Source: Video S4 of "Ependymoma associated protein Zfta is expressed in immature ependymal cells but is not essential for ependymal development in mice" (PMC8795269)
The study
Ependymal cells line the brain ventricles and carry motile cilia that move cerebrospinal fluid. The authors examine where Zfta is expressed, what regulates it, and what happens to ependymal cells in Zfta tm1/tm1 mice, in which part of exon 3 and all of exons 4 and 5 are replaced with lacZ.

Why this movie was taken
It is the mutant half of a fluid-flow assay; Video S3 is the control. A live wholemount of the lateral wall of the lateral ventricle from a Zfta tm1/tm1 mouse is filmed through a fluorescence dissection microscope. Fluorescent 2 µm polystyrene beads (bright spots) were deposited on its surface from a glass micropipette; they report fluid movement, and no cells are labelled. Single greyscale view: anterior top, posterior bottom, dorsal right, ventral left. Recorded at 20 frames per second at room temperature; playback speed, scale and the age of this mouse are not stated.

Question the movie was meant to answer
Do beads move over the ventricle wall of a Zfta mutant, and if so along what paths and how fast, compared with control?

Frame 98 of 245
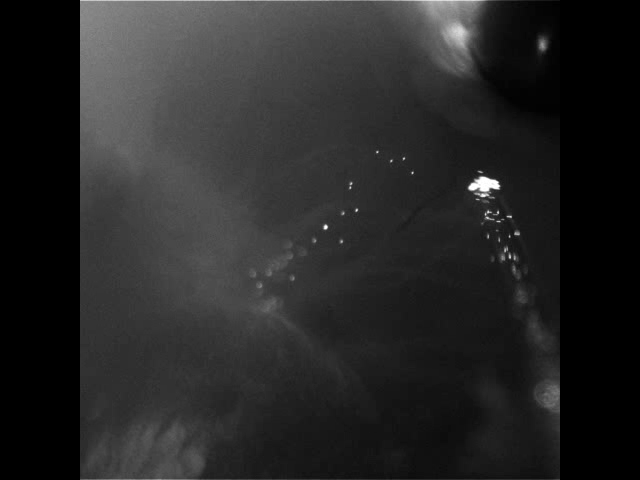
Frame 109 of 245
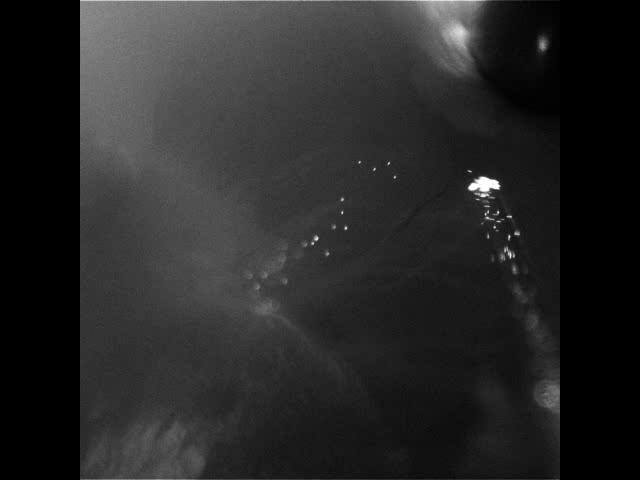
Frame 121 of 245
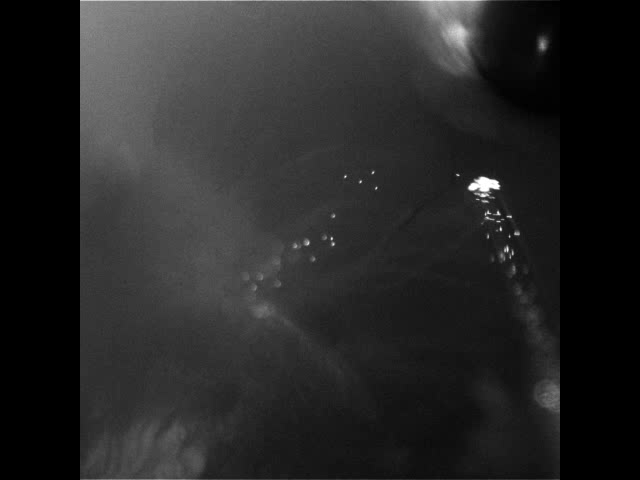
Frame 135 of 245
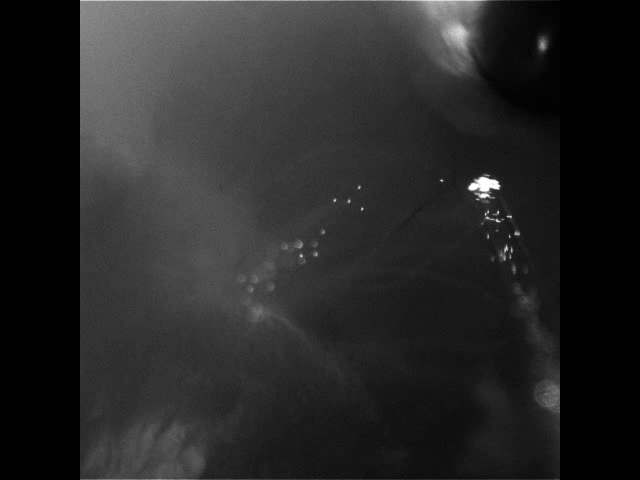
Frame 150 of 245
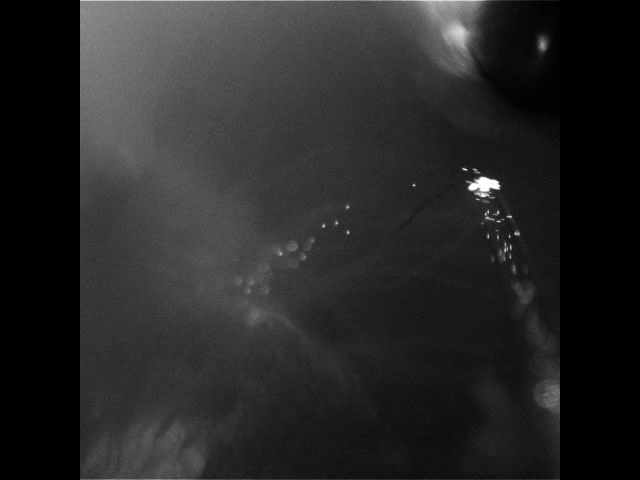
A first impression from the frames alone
A bead quartet first spreads, then shrinks in area as it slows and blurs, suggesting fluid leaves the wall plane. Seen: the same four beads can be followed through the bend. By eye on the contact sheets, the quadrilateral they outline grows by about a third between frames 98 and 150. It then loses roughly 40% of that area by frame 188, while all four beads defocus and slow. Established: fluid is incompressible and cannot cross the ependyma, so real in-plane contraction near the wall requires flow away from it. Inference: the ventral slow zone may be a place where cilia-driven near-wall flow converges and lifts off. That would explain slowing, bunching and blur together without weak cilia. Alternatives are a wall that tilts away, which foreshortens the group, or beads at different heights being sheared past one another. The summary says control beads also slow and blur, so this is probably normal hydrodynamics rather than a Zfta effect.

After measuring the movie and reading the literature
Beads probably rise off the ventricle wall
At the ventral end of the stream on an isolated brain-ventricle wall, beads slow and go out of focus at differing heights, most likely because the fluid leaves the surface, and in the control movie 9 of 28 tracked beads then drift back the way they came.

Two things could not be shown. No movie measures bead height, and in the mutant the whole-field convergence is not secure when beads rather than overlapping triangles are resampled.

Ependymal cilia push fluid along the ventricle wall, and beads report that flow. The first reader saw four beads spread, then draw together as they slowed and blurred, and suspected that fluid was leaving the wall.

The observation holds for that one quartet. Its outline grows from 174 to 242 px2 between frames 98 and 140 and falls to 143 px2 by 188, well beyond error; speed more than halves from frame 146 to 188 and bead radius doubles. Percentages depend on the outline: the convex hull loses 30% rather than 41%.

Is the quartet typical? Of mutant beads that enter the slow zone sharp, 20 of 22 blur. Mutant triplets mostly contract where the stream slows (46 of 67 at x 300-340), but the track-based interval just includes zero, and sharp-only triangles cannot settle it. Contraction in the control's ventral zone is firmer: 59 of 71 triplets, interval below zero, and barely so for sharp-only beads.

Why do beads blur? A sloping wall would blur all beads at a given place alike. In the mutant, sharp beads pass beside and beneath blurred ones (24 pairs; frames 132-144) and are usually faster. Blur also grows with time spent in the zone, although position explains part of it. So beads lie at several heights, and some wall tilt remains likely.

The control adds direction. Nine of 28 zone tracks stop at the ventral turn and travel back dorsally, mostly blurring as they go, near a stationary spot that stays nearly sharp. An overturning roll would produce this. Two control results do not help: only 9 of 25 entering beads blur, and blurred beads there are not slower than sharp ones.

None of 29 mutant zone tracks reverses. With one preparation per genotype and different tissue geometry, this says nothing about Zfta.

The paper reports dorsal-to-ventral flow in both genotypes and unchanged speed; Fig. 6C-D and the passages read show no convergence, blur or return flow. The nearest paper describes abrupt, in-plane changes of microflow on the same tissue; cilia-driven vortices are known in coral and in models. What is left is a likely new instance of familiar hydrodynamics, with a warning that bead speed may depend on height and path section. Z-resolved tracking with and without arrested cilia would settle it.

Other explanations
(a) Beads at different heights sheared past each other with no net convergence: about 20% as sole cause of the mutant quartet's shrinkage. For: triangle ABD flips sign, sharp beads overtake blurred ones, and mutant divergence is not secure with tracks resampled, nor among sharp-only triangles. Against: control contraction persists for sharp-only triangles, and beads that arrived sharp still have to gain different heights somehow.
(b) Wall tilting away and foreshortening the group: about 12% as main cause, and some tilt is likely. For: the mutant slow zone borders out-of-focus tissue; 33% of mutant blur variance follows position; no stuck bead shows the wall focus there. Against: sharp and blurred beads coexist; a 41% loss by tilt alone needs about 54 degrees; tilt cannot reverse control beads.
(c) Weak cilia or Zfta effect: under 5% for lift-off as such, since the control also shows blurring and contraction. The genotype differences in blur (20/22 v 9/25) and reversal (0/29 v 9/28) cannot be assigned with one preparation each.
(d) Tracking or focus artefact: under 3%; errors are far below the change and newly arriving beads stay sharp.
(e) Sedimentation: about 0.1 um/s (Stokes estimate), negligible in a clip of roughly 12 s.

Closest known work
Nearest: PMC11870595 (opened, passages; preprint), bead tracking on mouse lateral-ventricle explants, where microflows change direction abruptly and detour dorsally and ventrally, attributed to cilia domains. Same tissue and assay; passages read treat it in-plane, with no height or overhead return flow.
PMC7017332 (opened, passages): review of third-ventricle explants with straight flows, bends and whirls traced by beads. Same approach; another ventricle, in-plane maps.
PMC7200650 (opened, passages): coral cilia vortices 200-500 um across with flow towards and away from tissue. Same kind of overturning roll; other organism, imposed current.
PMC12344991 (opened, passages): zebrafish model where cilia traction alone gives large vortices; simulation of an intact ventricle.
PMC3350447 (opened, passages): closed circular bead movements in living Xenopus ventricles; intact animal.
PMC12779159 (opened, passages): ciliary simulation with swirls and vertical mixing; airway scale.
PMC10442439 (opened, passages): beads used to measure shear in explant culture; no lift-off in passages read.
Left as new: evidence for a ventral lift-off, with dorsal return of out-of-focus beads, on one isolated control lateral-ventricle wall.

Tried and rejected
Narrow divergence intervals of a check: withdrawn, because triangles share beads; track resampling widens all mutant intervals across zero. Statement that the control shows the effect more strongly: withdrawn; it shows stronger contraction and reversal but fewer blurred beads (9/25 v 20/22). Foreshortening as main cause: unlikely, not excluded for the mutant. Using disc asymmetry to tell above from below focus: shaft discs are distorted by glass, not used. Quartet tracking after frame 206: identities merge. Control track 56-203, sitting on the stationary spot, is probably a linking switch and is not counted. Same-place speed comparison in the control went the other way (sharp 0.31, blurred 0.38 px/frame; sharp faster in 42%): sharp beads are also stopping there, but it does not support a slower upper layer.

